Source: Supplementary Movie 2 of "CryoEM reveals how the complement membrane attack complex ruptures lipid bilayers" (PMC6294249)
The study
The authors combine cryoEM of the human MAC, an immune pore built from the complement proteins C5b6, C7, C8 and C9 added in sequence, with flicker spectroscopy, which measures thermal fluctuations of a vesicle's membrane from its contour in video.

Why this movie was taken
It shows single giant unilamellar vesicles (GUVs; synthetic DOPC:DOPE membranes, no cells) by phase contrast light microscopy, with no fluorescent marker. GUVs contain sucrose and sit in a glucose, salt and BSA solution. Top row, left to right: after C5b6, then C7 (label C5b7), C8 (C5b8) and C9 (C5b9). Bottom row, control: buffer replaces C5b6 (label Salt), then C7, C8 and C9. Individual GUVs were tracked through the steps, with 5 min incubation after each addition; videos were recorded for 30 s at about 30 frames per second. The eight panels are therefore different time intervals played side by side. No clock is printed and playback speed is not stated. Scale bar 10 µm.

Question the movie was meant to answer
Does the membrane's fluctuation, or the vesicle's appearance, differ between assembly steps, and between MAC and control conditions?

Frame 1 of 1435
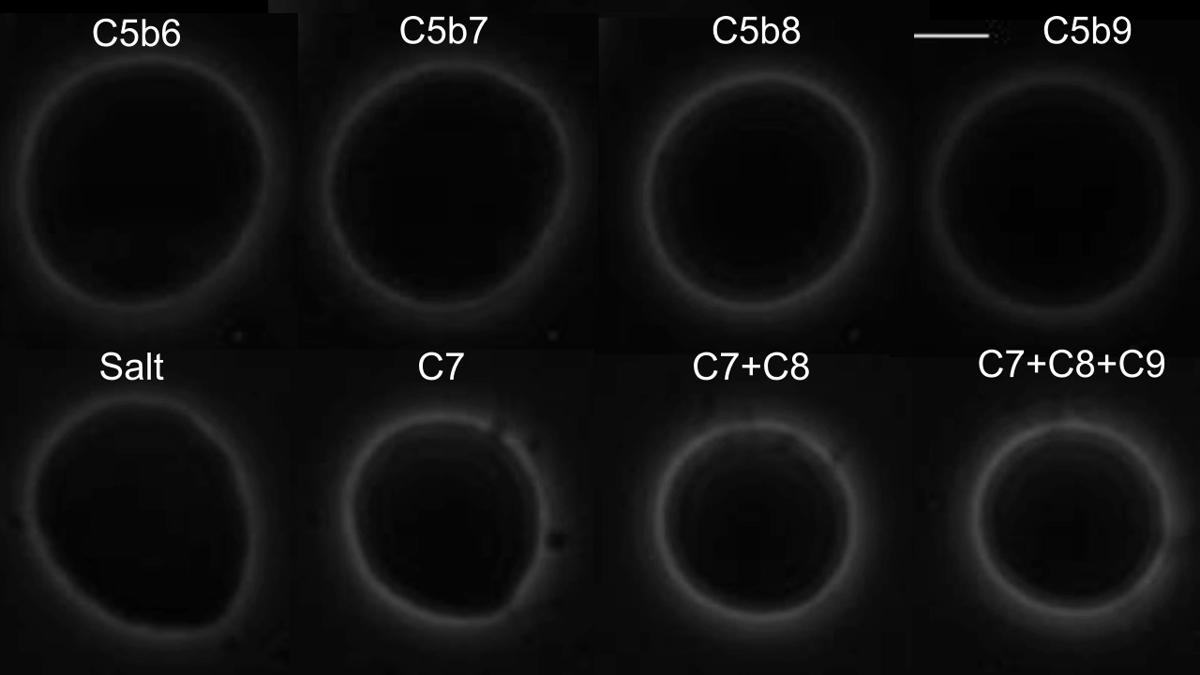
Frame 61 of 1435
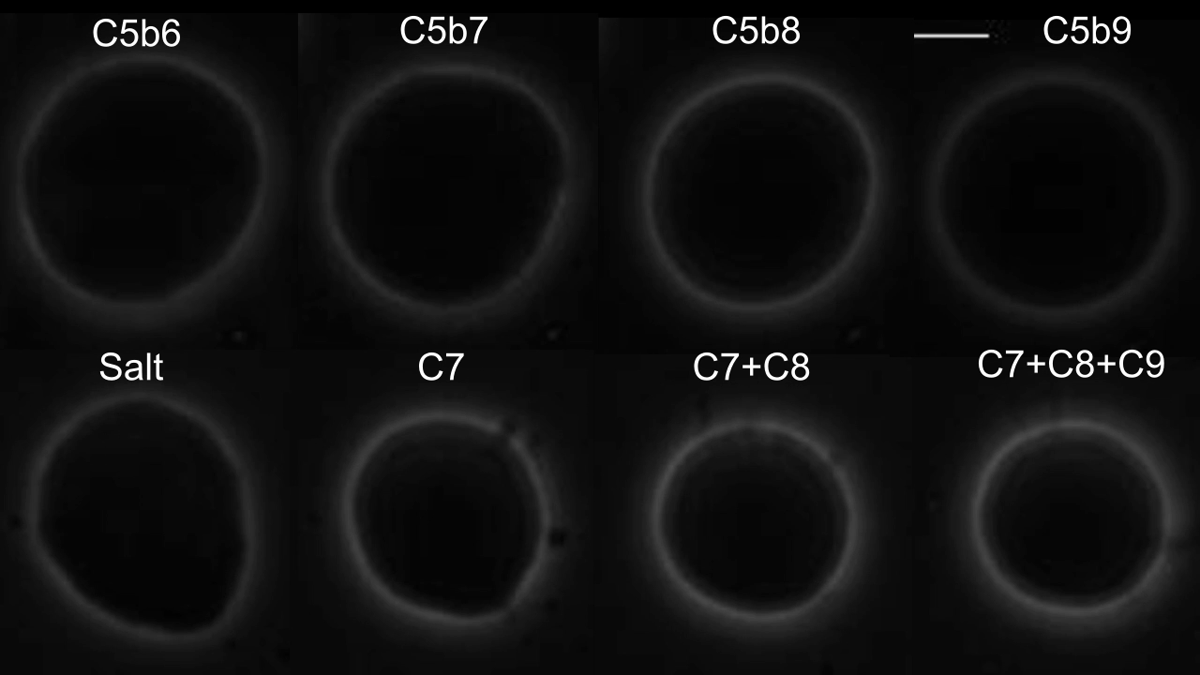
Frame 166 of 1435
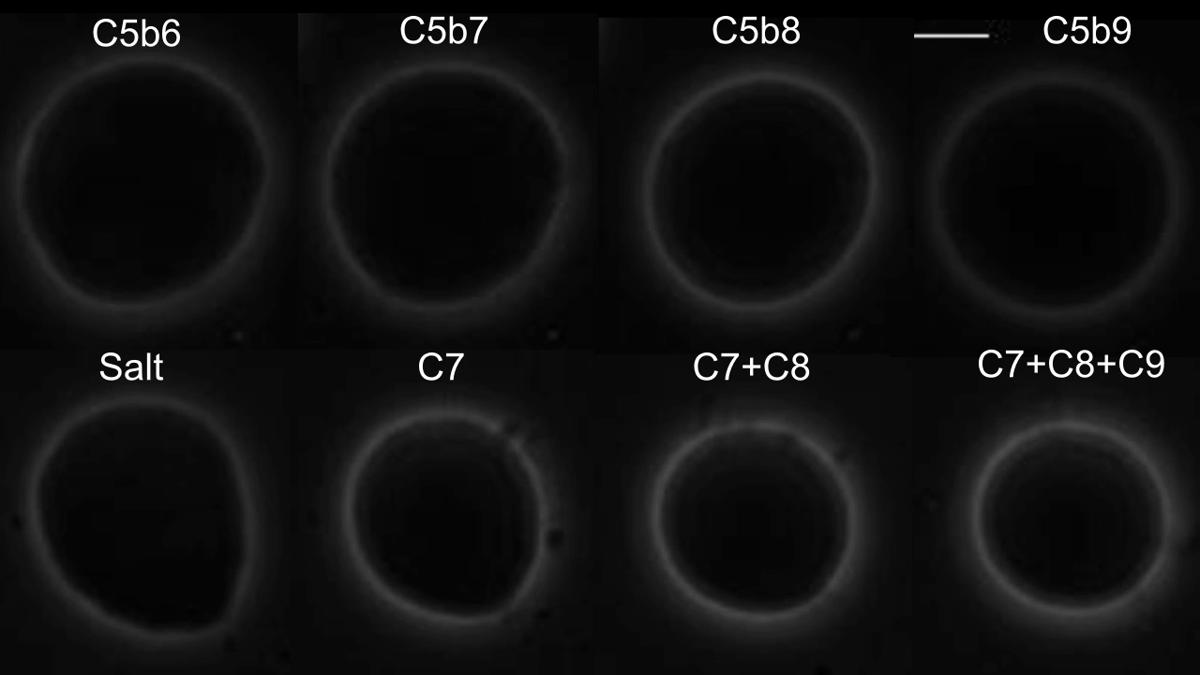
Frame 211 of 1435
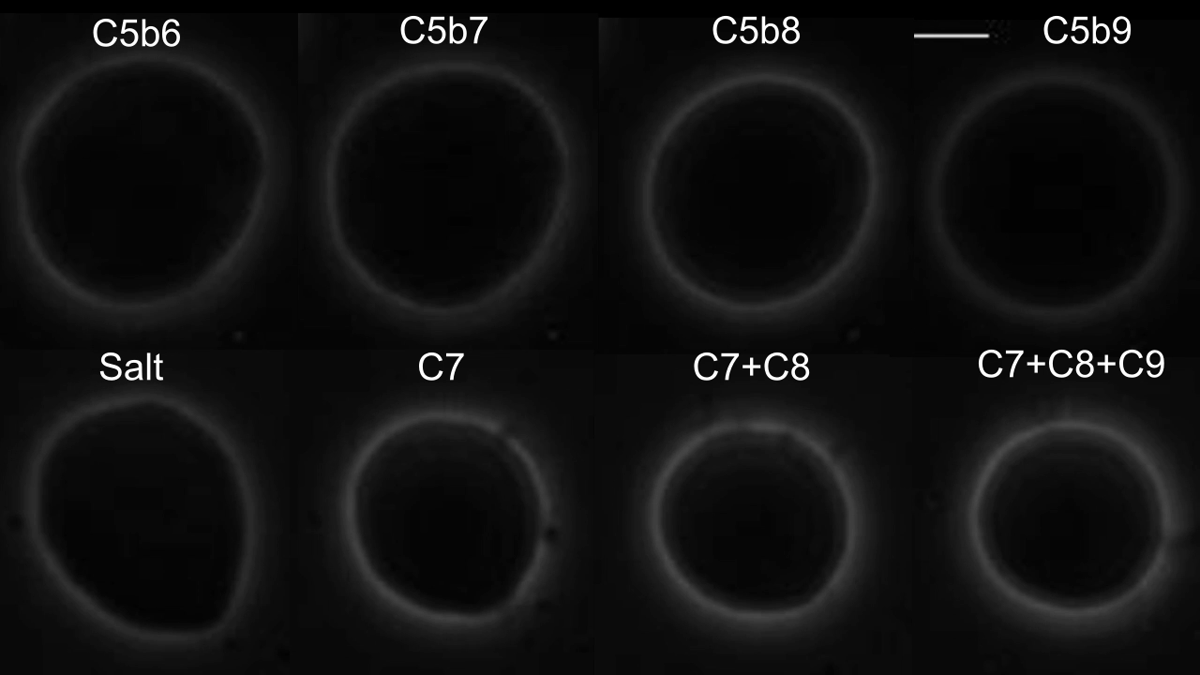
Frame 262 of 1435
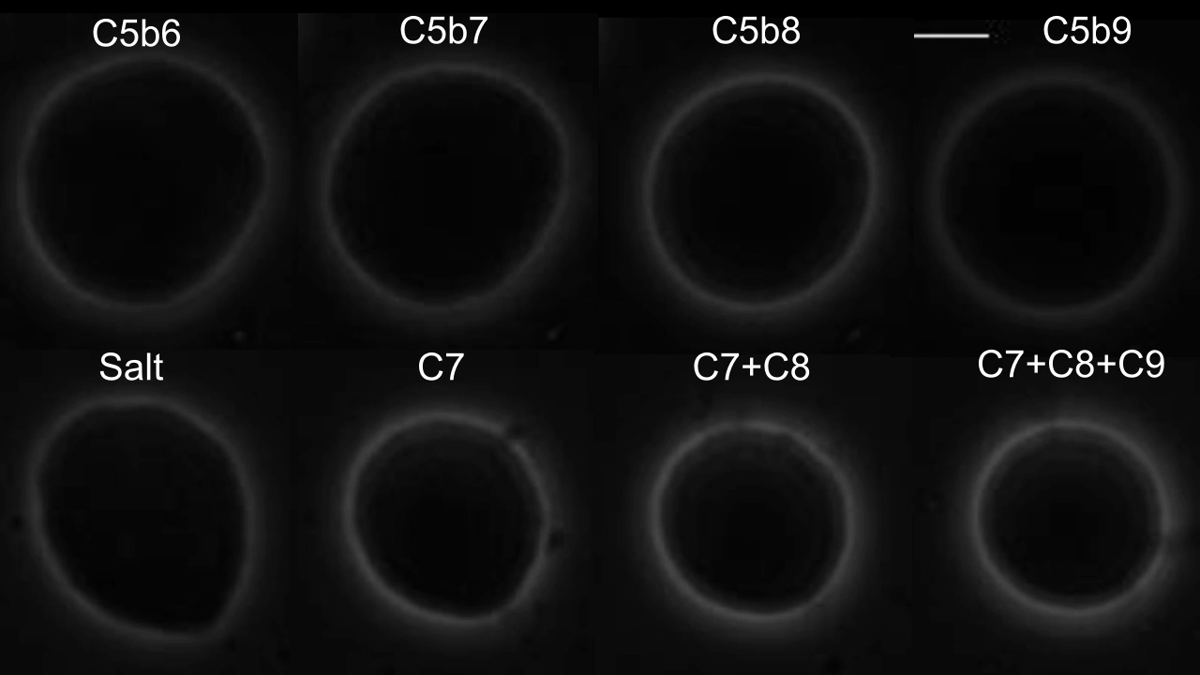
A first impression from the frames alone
C5b8 vesicle is quiet while still non-spherical. Seen: the outline wanders about 0.3% of the radius, against about 0.9% in C5b7 and 0.56% in C7+C8. It still keeps an axis ratio near 1.07 along the same direction as C5b6 and C5b7 (values from my notes). Established: tension alone drives a free fluid vesicle toward a sphere, so a taut vesicle should be round and only a slack one should stay elongated, and a slack one should flicker. Inference: quiet plus elongated is hard to get from tension alone. It could mean a stiffer membrane, a protein layer that holds shape after C8 crosses the bilayer, or an external hold such as adhesion. Unequal pixel scaling or a tilted optical axis could mimic the elongation, although the near-circular C5b9 argues against a scaling error common to all panels.

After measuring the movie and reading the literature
A quiet, taut vesicle that stays slightly elongated
After complement C8 was added, the one vesicle shown stopped flickering but stayed about 7% longer along one axis; its motion looks more like that of a tauter membrane than of a stiffer one, what keeps it elongated is untested, and the one control vesicle also quietened without the starter complex.

A free fluid vesicle under tension should be round, and a slack one should flicker. In this movie 1 of 1 C5b8 vesicle does neither. Its outline fluctuates by 0.36% of its radius, against 1.00% in C5b7 and 0.67% in the C7+C8 control, while the mean outline keeps an axis ratio of 1.07-1.08 within two degrees of the C5b6 and C5b7 axes. The elongation is mostly diagonal, so stretching a panel in x or y cannot produce it, and C5b9 is near round. Focus differs between panels and could still matter.

What cannot be tested comes first. There is one vesicle per row, no usable second movie, no adhesion test and no shear test. The cause of the elongation is therefore inferred.

The quieting itself is in the paper (Fig. 4), which explains it by a higher bending modulus. I fitted the paper's formula. In 14 of 16 fits, one a near tie, raised tension with a normal modulus describes C5b8 better than a raised modulus alone, at roughly 15-20 times the C5b7 tension. In 2 of 16, both with the gradient edge and C5b9-like noise, the modulus fits better, though it must be about 65-70 times normal. Moderate stiffening alongside tension is not excluded. Supplementary Fig. 7a shows a positive mean tension change at C8, but about half of its dots are near zero, and the representative spectra in Supplementary Fig. 7b look more like stiffening. I claim tension for this vesicle only.

A weak external hold could keep a taut vesicle elongated. The C5b8 centre is confined to 0.012-0.014 um2, whereas the walk of C5b7, injected into the same frames, reads 0.51. But C5b7 wanders with the same axis, the near-round C7+C8+C9 vesicle is also confined, and no pinned rim point is seen. I put tension plus a hold at about 40%. A protein layer with shear resistance remains possible, about 15%.

The control vesicle is a caution: without C5b6, 1 of 1 falls from 1.68% to 0.53%, with fitted tension rising from 6.6e-9 to 3.1e-7 N/m. So quieting in a single example need not come from the pore, although the paper's population separates the conditions.

The nearest papers opened, besides the source, concern adhered nonspherical vesicles and protein-stiffened ones. The finding is real, modest, and would be settled by the raw videos of all 18 vesicles.

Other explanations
(a) Stiffer membrane alone (the paper's reading): preferred in 2 of 16 fits, but always needs about 40-100 times the C5b7 modulus, against a paper change of about 1e-19 J. 12%. Stiffening together with tension remains open.
(b) Protein layer that resists shear and keeps the earlier shape: explains quiet plus elongated, and the unchanged axis. No test of shear is possible here; against it, the axis was present in C5b6 and C5b7, which flicker freely, and C5b9 is near round. About 15%.
(c) Free slack prolate vesicle: at the fitted tension, tension times radius squared over modulus is about 1800, so a free vesicle should be round (inference). It revives if the modulus-only fits are right. 8%.
(d) Display scaling: excluded for x or y stretch. Focus does differ: fitted radius is 121, 114 and 119 px in C5b7, C5b8 and C5b9, so a focal-plane effect on shape is not excluded. 10%.

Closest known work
PMC6294249 (source, opened) is nearest: same vesicle and same C8 quieting, explained by bending modulus. What is left as new is only that this example keeps a fixed elongation while quiet, and that its spectrum is mostly better fitted by tension.
PMC12550850 (opened in passages): adhered GUVs take nonspherical shapes with fitted tension and adhesion; no pore proteins, no flicker.
PMC8456183 (opened in passages): lactose permease raises GUV bending rigidity by fluctuation analysis; vesicles remain spherical, and defective nonspherical ones are rejected.
PMC6502846 and PMC9935631 (opened, searched for tension, bending, flicker, rigid): no vesicle mechanics found.
PMC10690299 (abstract only): pressurised vesicles take spindle shapes under polar point forces; theory.

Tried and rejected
First contours locked onto printed labels in the bottom row and were redone with text masked; small label remnants still touch the C5b6 contour.
Subtracting the raw C5b9 floor removed all C5b8 signal, because C5b9 is dimmer and noisier; replaced by scaled noise.
My first draft gave 65% for tension plus an external hold and called the modulus-only fit a failure; a check showed that it depends on edge and noise model in 2 of 16 fits, and that confinement also occurs in a near-round vesicle, so it was lowered.
Debris tracking per frame was too noisy (1-2 px) to correct stage motion. No pinned rim point was found.
C7 fits give a low modulus (2.7e-20 J by ring peak, 6.1e-20 by gradient), so absolute values from this compressed movie are rough.

